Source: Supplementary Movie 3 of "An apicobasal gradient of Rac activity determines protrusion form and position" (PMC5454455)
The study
The authors image the epithelium of the notum (back of the thorax) in living Drosophila pupae, about 12-15 h after puparium formation, and test how apicobasal polarity proteins and the GTPase Rac affect the shape and position of actin-based protrusions.

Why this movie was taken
It is the wild-type reference for similar movies of cells mutant for the polarity genes dlg or lgl. Well-spaced cells within the sheet are labelled; the text indicates GFP:Moe (actin-binding domain of Moesin fused to GFP, reporting actin filaments), although the caption says only "labelled". Single greyscale panel: a projection of the basal 6 µm of the cell, where the paper describes filopodia and lamellipodia. The main cell is near the centre; part of another bright object is at upper right. 39 frames, about 25 s apart, clock at top left running from 00:00:00 to 00:16:01 (about 16 min). Scale bar 10 µm. The file number alone leaves slight doubt about which supplementary movie this is.

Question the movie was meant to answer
What form do the protrusions at the base of a wild-type epithelial cell take, and how, if at all, do they change over time?

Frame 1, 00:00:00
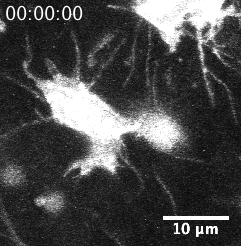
The notum is a single-layered epithelium whose cells are joined apically by adherens junctions, while their basal ends spread beneath their neighbours. Here only scattered cells carry the label, probably GFP:Moe, which binds actin filaments, so each cell's basal protrusions stand out against unlabelled neighbours that fill the dark space. Two kinds of protrusion are expected: filopodia, built from parallel actin bundles, and lamellipodia, sheets of branched actin that in many cells form downstream of Rac through SCAR/WAVE and Arp2/3. The study asks how polarity proteins such as Dlg and Lgl, together with Rac, set their shape and position; this wild-type cell is the reference.

At the start the cell already bears both kinds. Its elongated body sends out thin filopodia several micrometres long, some bent, and from one flank a broad sheet about 5 µm wide ends in pointed corners, as a lamellipodium with embedded or emerging bundles would. A narrow neck joins the body to a rounded, hazier lobe, which could be part of the same cell or another labelled cell overlapping in projection. The bright neighbour extends long, branching filopodia too, so some fine processes between them cannot be assigned to either. One frame cannot show which protrusions are growing, retracting or stable.

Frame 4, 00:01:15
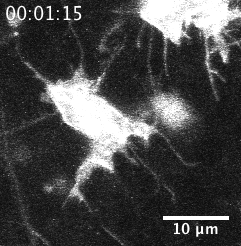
The cell reshapes its basal protrusions within about a minute. The flank lamellipodium does not advance as one front: one corner extends by roughly 2-3 µm into a narrow arm, ending at 01:15 in a forked tip with two fine filopodia, while the other corner stays short and the web between them draws back. Branched actin probably now assembles mainly at the arm's tip, with bundles emerging from it, though pulling back of the intervening sheet would give a similar shape.

Filopodia turn over individually. On the neighbour, one shrinks to a stub and a side branch loses most of its length in the last 25 s, while its parent shaft persists. This suggests length is controlled locally, although tilting out of the imaged depth could mimic retraction.

The rounded lobe is probably not part of the cell: it separates and moves in the same direction as the other hazy bodies, as objects at another depth would, exposing a small pointed sheet with its own filopodium.

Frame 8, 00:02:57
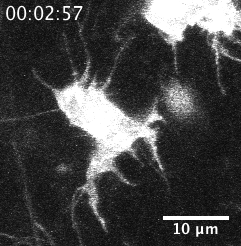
The cell now replaces sheet with spikes, and individual protrusions switch between growth and retraction within one or two frames. Both filopodia of the forked arm lengthen; by 02:57 one is still thin, while its partner has thickened from the base into a tapered arm and lost its fine distal end. Branched actin is probably filling in along a bundle laid down first, though added parallel filaments would look similar.

The web's short corner, only a point at 01:15, bears a filopodium about 5-6 µm long by 01:41, which then slowly shortens and bends. Such a fast appearance suits formin- or Ena-driven elongation, or a process swinging into the imaged depth. At the cell's far end, a filopodium of about 9 µm is gone by 02:06, and a tapered spike grows nearby.

Opposite the arm, a new filopodium joins a persistent one as another shortens, so growth and loss coexist across the same cell, suggesting local control.

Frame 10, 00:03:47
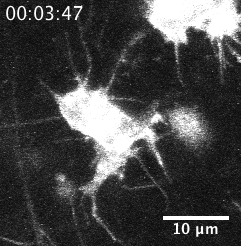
The cell converts more sheet into thin filopodia. The arm that had thickened by 02:57 slims over the next two frames while lengthening by about 1 µm, so any branched actin filling it was short-lived. A sharp kink at 03:47 suggests that it buckled or met an obstacle, perhaps a neighbour's base.

Nearby, the web's short-corner filopodium shrinks to a stub. The 8 µm process that now stands clear beside it is probably not new: a fine filopodium with a similar bent tip already ran along the far-end spike at 02:57 and no longer does. It has probably swung sideways and lined up with the 3 µm process there, rather than assembling in 25 s. The fine strand crossing it could be a side branch or the displaced end of the shortened filopodium.

Thin new filopodia also emerge from both flanks, one reaching about 5 µm. The far-end sheet's pointed filopodium fades to a faint stub as the sheet contracts to a bright knot, probably compacted actin. The persisting spike shows that turnover remains selective.

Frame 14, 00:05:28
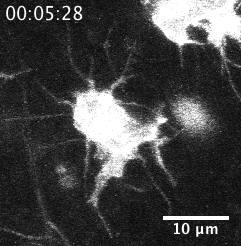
The cell keeps its protrusion count fairly steady while exchanging individual members. On the flank opposite the far-end spike, a filopodium grows from a bright spot through short stubs to about 5-6 µm by 05:28. Its continuous lengthening, roughly 3-4 µm/min, fits actin assembly at the tip better than an existing process swinging into the imaged depth. Meanwhile a long filopodium at the upper end shrinks to about 3 µm, mostly within the last 50 s.

The forked arm reverses its earlier slimming: one filopodium disappears by 05:03, while the other straightens and shortens as the broad arm advances along its base. Branched actin has probably filled in around that bundle again. An upper-flank process likewise thickens and forks at its base.

The crossing strand curls, then separates from the process it crossed, making a fixed side branch less likely. In the neighbour, a thin bridge grows across a notch and encloses a gap, so its edge remodels too.

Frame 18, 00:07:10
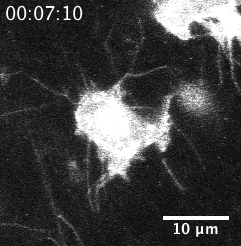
The cell shifts its broad actin from one side to the other. At the far end, the bright knot left when the sheet contracted regrows: a small spur at 05:54 becomes an arm about 4 µm long by 06:19, then thickens as the edge beside it fills in. New branched actin probably drives this. The arm's hooked tip abuts the rounded lobe, but the projection cannot show whether they touch.

Meanwhile the forked arm thins from 05:54 and, with its remaining filopodium, falls from about 11 to 6 µm, leaving a thin, bent strand beside a blunt base; its refilling was again transient. Competition for shared Rac or actin could link the two changes, but coincidence is equally possible.

Filopodia keep turning over: an upper-flank branch lengthens steadily at about 2.5 µm/min, consistent with tip assembly, and a fine far-end filopodium reaches about 8 µm. The filopodium that grew on the opposite flank by 05:28 now runs about 10 µm, though its outer part lies beside the arm's remnant. The long upper filopodium shrinks, and the process beside the arm fades from view, by retraction or by leaving the imaged depth.

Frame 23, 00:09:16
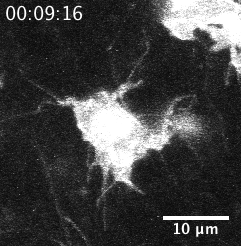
The cell again turns broad actin into filopodia at its far end and does the reverse elsewhere. The recently thickened far-end arm slims, and by 08:00 its tip carries a filopodium about 5 µm long. Part of this may have been hidden under the hazy lobe, which moves off just then. At 08:26 the filopodium crosses or meets a fine process from the neighbour, but by 09:16 it curls back, so any contact was brief.

The upper-flank branch stops lengthening and shortens from about 6 to 3 µm after 08:00, ending stubby and thick, probably as actin fills its base. At the opposite corner the cell draws out into a tapered spur from which two filopodia diverge. The blunt base left by the forked arm also sharpens, sprouting a 2-3 µm filopodium in the last 25 s.

Both long filopodia below the far end are largely lost by 09:16. One, the successor of the early spike, dims from its base from 08:00 with its tip barely moving, which suggests filament loss or departure from the imaged depth. The other keeps about 8 µm until 08:51, then shows only about 3 µm one frame later.

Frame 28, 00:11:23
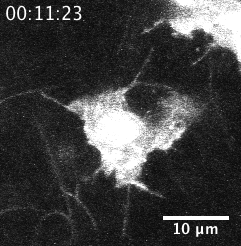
The cell replaces one set of filopodia with another while its far-end sheet broadens. Under the lower corner, the older filopodia shorten to stubs by about 10:32. Beside them a new one reaches roughly 3 µm at 10:07, 6 µm at 10:32 and 7-8 µm by 11:23. This decelerating growth suggests tip assembly approaching a balance with retrograde flow or disassembly. The adjacent spur lengthens and thickens at its base, probably by adding bundled or branched actin.

The upper-flank stub thins again, then lengthens from about 3 to 8 µm between 10:07 and 10:57, arching across the notch before dimming. Its earlier thickening was therefore brief.

The far-end filopodium re-extends to cross or meet the neighbour's process at 10:07, then largely disappears as the arm widens into a scalloped sheet. The hazy lobe overlaps it, so only its clear edge is reliable evidence of actin filling. At the opposite corner, two filopodia give way to one whose base thickens, then slims. From 10:07 to 11:23 its tip stays end to end with a long, faint process that has run to this side of the cell since the start. Notum basal filopodia are known to carry intermittent Delta-Notch signals between cells that are not neighbours [PMC3104346], but this could be contact, overlap or one continuous process.

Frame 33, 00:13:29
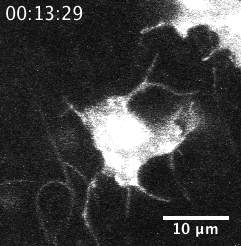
The cell draws its upper flank into a forked arm while filopodia elsewhere thin or shorten. The notch-spanning process is reduced to a short curled strand at 12:13, then regrows at about 3 µm/min to roughly 8 µm by 13:29. Its base thickens and carries the fork outward, so branched actin probably fills in behind elongating bundles.

Under the lower corner, the recent filopodium shortens from nearly 8 to about 4.5 µm by 12:39, then almost stalls. The adjacent spur keeps its length but slims, suggesting loss of basal actin without tip retraction. The opposite-corner filopodium also shortens, after separating from a faint strand it had met or overlapped.

A 7 µm process beneath the far-end sheet appears within one frame, probably entering the imaged depth rather than assembling entirely, then fades along its shaft. At the remaining lower corner, a bright strand shifts toward the cell and looks continuous with it from 13:04; contact, overlap or a shared origin cannot be distinguished.

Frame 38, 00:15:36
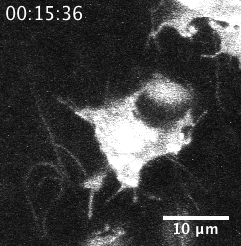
The cell dismantles its forked upper arm while drawing the opposite corner into a spike. The fork's upright filopodium, about 4 µm until 14:45, halves to about 2 µm by 15:10, and its notch-spanning partner dims. The hazy lobe then slides over both, so their final loss is unproven. At the opposite corner, one of two filopodia diverging at 13:54 is only a stub by 14:20, which fits retraction better than bundles zippering together. The other persists, with a faint companion again at 15:10, and the base later tapers into a thicker arm.

Under the lower corner, one filopodium shrinks to about 2 µm and the spur fades from its base. A new filopodium appears beside them by 14:45 and reaches about 3 µm. The adjacent strand roughly halves in length as a small sheet forms at its top, probably branched actin, though its owner remains uncertain.

As the lobe moves off, the far-end sheet proves smaller than it looked, so some of the earlier widening was the lobe; a short filopodium is exposed or newly grown there.

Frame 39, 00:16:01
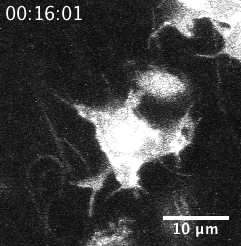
The cell keeps exchanging protrusions to the end. At the far end, the sheet's upper corner sharpens into a tapered spike 1-2 µm longer, while the adjacent filopodium shortens to a small spur. Actin now nearly closes around a gap in that sheet, and a process of about 2 µm appears below it. The fine strand nearby bends into a shallow arc, so it is flexible rather than anchored along its length.

As the lobe moves off, the upper arm proves to be a short, blunt stub. This supports real loss of most of the fork, though its tip may still be hidden. The small sheet beside the lower corner grows a pointed corner about 2 µm long, with its lower strand little changed.

Across the 16 minutes, this wild-type cell maintains a mixture of filopodia and small sheets whose individual members last from under a minute to about ten minutes. Local control of actin assembly probably explains this, but Rac activity itself was not visible here.

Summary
Notum epithelial cells are joined apically, while their bases extend actin protrusions beneath neighbours. In this tissue such filopodia carry intermittent Delta-Notch signals that help space the bristles [PMC3104346]; signalling was not reported here. Filopodia contain parallel actin bundles; sheets probably contain branched actin. Here both coexist and exchange members for 16 minutes.

At 00:00 the elongated cell bears long filopodia and a flank sheet about 5 µm wide. By 01:15–03:47 that sheet has become a forked arm and filopodia. The arm refills, then by 07:10 is reduced to a thin, bent strand, while a compacted far-end sheet regrows into an arm. From 08:00 that arm slims, then broadens again, although a hazy overlying lobe exaggerated its size. The upper flank forms a fork by 13:29, much of it apparently lost by 16:01. The cell ends roughly triangular, with a tapered spike, a small gapped sheet and short filopodia.

Growth at about 2.5–6 µm/min fits tip assembly. Opposite changes occurring together suggest local control, perhaps with competition for actin or its regulators; neither was measured.

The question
The wild-type cell's base carries two interconverting forms: thin, sometimes branched filopodia, mostly 3–10 µm long, and small sheets or tapered arms at a few sites around its edge. Individual protrusions grow, bend, shorten or vanish within about 25 s to several minutes, yet the mixture persists (00:00, 03:47, 07:10, 13:29, 16:01). A few last much longer: one upper filopodium can be followed for nearly 10 minutes, in line with a mean filopodial lifetime of about 500 s reported for this tissue [PMC3104346]. Sheets turn into filopodia by 03:47; sheet-like actin regrows by 07:10.

The movie answers the question clearly for this one cell's forms and turnover, but only partly for lifetimes and ownership, because processes may leave the imaged 6 µm or overlap a neighbour's. It cannot test Rac, Dlg or Lgl, or show apical protrusions.

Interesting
1. Smooth notches about 4–6 µm across indent both cells at 13:29, and a fine strand nearby forms a loop of similar size. Protrusions may follow the rounded bases of unlabelled neighbours; edge tension between protruding corners could also curve them. Confidence: low to moderate. Test: label all membranes, then cut an edge by laser and measure recoil.

2. A gap persists in the far-end sheet at 13:29 and 16:01, almost enclosed by actin at the end, and the neighbour enclosed a gap earlier. Filopodia may join around unlabelled structures, or actin may be lost locally within a continuous sheet. Confidence: moderate that the gaps are real, low on cause. Test: image membrane and actin together at higher axial resolution.

3. The hazy lobe travels relative to the cell, so it is probably separate. It tends to shift in the same direction as another hazy body, and further hazy objects enter at the end, so tissue movement at another depth may carry them together; a labelled blood cell (hemocyte) crawling on its own fits less well. Confidence: low. Test: image deeper with a hemocyte marker.

